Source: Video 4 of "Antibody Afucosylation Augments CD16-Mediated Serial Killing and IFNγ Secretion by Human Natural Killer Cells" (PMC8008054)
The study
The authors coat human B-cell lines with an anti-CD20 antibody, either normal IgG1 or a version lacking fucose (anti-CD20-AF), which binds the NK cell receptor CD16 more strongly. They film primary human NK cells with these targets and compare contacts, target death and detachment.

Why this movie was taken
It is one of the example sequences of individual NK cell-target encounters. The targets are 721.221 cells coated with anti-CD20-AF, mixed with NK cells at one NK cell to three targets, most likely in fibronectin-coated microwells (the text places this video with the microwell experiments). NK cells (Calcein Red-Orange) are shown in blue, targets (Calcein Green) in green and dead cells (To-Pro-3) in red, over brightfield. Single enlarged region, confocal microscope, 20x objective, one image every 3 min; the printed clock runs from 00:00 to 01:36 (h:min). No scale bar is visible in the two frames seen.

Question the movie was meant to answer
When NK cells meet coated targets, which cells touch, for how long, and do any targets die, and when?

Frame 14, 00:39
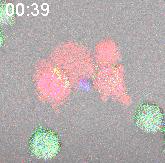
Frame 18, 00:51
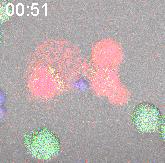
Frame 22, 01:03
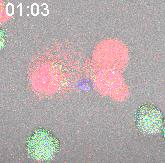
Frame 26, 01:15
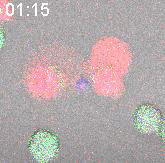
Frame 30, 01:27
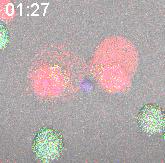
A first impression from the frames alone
The NK cell does not leave for almost an hour after both victims are dead. Seen: both targets are fully To-Pro-3 positive by 00:39, yet the NK cell is still between them at 01:36 and keeps its Calcein Red-Orange. Other NK cells crawl through the field in the same period, so the environment permits movement. Established: in other work target death often helps NK cells detach, and CD16 shedding assists. Inference: dense antibody on the ghost membranes may keep CD16 engaged; the cell could also be exhausted or wedged. A thin gap from the neighbour's body at 01:21 weakens the case for a firm synapse there, though the pale ghost of the main target may still touch it.

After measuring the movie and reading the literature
Killer cell stays beside two dead targets
After two antibody-coated B cells die, the one natural killer cell between them stays there, small and still, until the film ends about an hour later; the paper already counts killer cells that leave late or not at all.

First, what cannot be tested: attachment, CD16 engagement and the cell's later fate. The movie has no readout for the first two and stops too early for the third.

What is seen concerns one NK cell in one movie. Two B cells take up To-Pro-3, the main target reaching plateau by 00:33 and its neighbour by about 00:39-00:42. In all 20 frames from 00:39 to 01:36 the NK cell is between them, moving hardly more than living bystander targets, although the same tracking recorded steps of about 10-22 pixels before the kill. Frames are not repeated and the field does not drift. The cell keeps part of its calcein. Its red excess is about 14-30, higher than before contact but without an upward trend, and far below the 73 of an NK cell that turns red in Video 10.

Some measurements speak against a lasting synapse. The gap to the neighbour opens from 3 to 7 pixels, the bright body of the main target is 17-20 pixels away, and only its faint ghost reaches the NK cell. The cell also seems smaller, 99-140 pixels after the kill against 126-186 before, but these ranges overlap and free NK cells fade as well. A tethered cell, a resting cell and a slowly dying cell all fit.

Of five other movies opened, two show a stay of more than 45 minutes with a dead target. In Video 1 it lasts about 50 minutes before the NK cell appears to move on and kill again, though a second pale object makes identity less certain. In Video 3 it lasts about two hours, and the NK cell kills a second target without letting go. In Video 5 the NK cell leaves its victims. Videos 2 and 10 record too little time after death to count. These clips were chosen by the authors and give no rate.

The paper does not describe this cell's stay, but it counts the behaviour. With the afucosylated antibody 71.9% of NK cells detached after a first kill, against 53.3% with normal antibody; those that left took a median of about 12 minutes, with single cells up to about 95. The filmed cell could be a slow leaver or one of the 28% that did not leave; the clip ends too soon to say. Blocking CD16 shedding reduces detachment further. The 2018 study (PMC6122987) already describes NK cells staying on dead targets, and links this to NK death.

This is a real but ordinary example of something the source paper measures. Nothing new remains beyond one more individual.

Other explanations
Not mutually exclusive. 1) Stopped but not attached, i.e. resting after degranulation (about 35%). FOR: small and round, widening gap. AGAINST: stays at the edge of the ghost; needs a flow test, not possible here. 2) Early activation-induced damage or death (about 15%). FOR: mean area about three quarters of earlier, calcein loss; NK cells that fail to detach die more often (PMC6122987); the Video 10 NK turns red. AGAINST: no To-Pro-3 entry trend by 01:36; size ranges overlap; free NK cells fade as well. 3) Wedged between swollen bodies (about 5%). AGAINST: open space below and a gap at right. 4) Artefact of drift or repeated frames (<2%). AGAINST: all 32 frame differences are 13.7-16.4 grey levels and bystanders are steady. 5) Would leave later: not excluded; Video 1 suggests a departure after about 50 min, with the identity caveat. Exhaustion: untestable here.

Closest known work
Nearest: the source paper, PMC8008054 (opened): same cells, antibody and measurement, with non-detaching and slow cells plotted; it only lacks a description of this individual. PMC6122987 (Srpan 2018, opened by passages, figures not viewed): NK cells and rituximab-coated Daudi cells; with TAPI-0 one kills two targets and cannot detach by 480 min, another stays on a dead target to the end, another dies after failing to detach; failure to detach linked to NK death. Differs: inhibitor in those examples, normal antibody. PMC3991275 (opened, abstract): high-affinity Fc antibody raises activation-induced NK death; no residence data. PMC2980494 (opened by passages): microwell killing imaging; nothing on detachment in the passages read. PMC1828617 (search abstract only). Left as new: nothing beyond one more example, without inhibitor, after a near-simultaneous double kill.

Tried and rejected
Drift and frozen frames: rejected by bystander tracking and frame differences. To-Pro-3 uptake by the NK cell, with the Video 10 NK as a positive case: not found. Wedging: rejected; firm contact with the neighbour: not supported. Shrinkage: kept as a note only, since size ranges overlap and bleaching controls are short or clipped. B-minus-max(R,G) area was dropped as a size measure because red and green haze lowers it. Video 10's reddening first appears in a split-block frame (69), so its exact timing was not used. An earlier count of 3 of 5 movies was cut to 2 of 5 because Video 10 has too little time after target death.

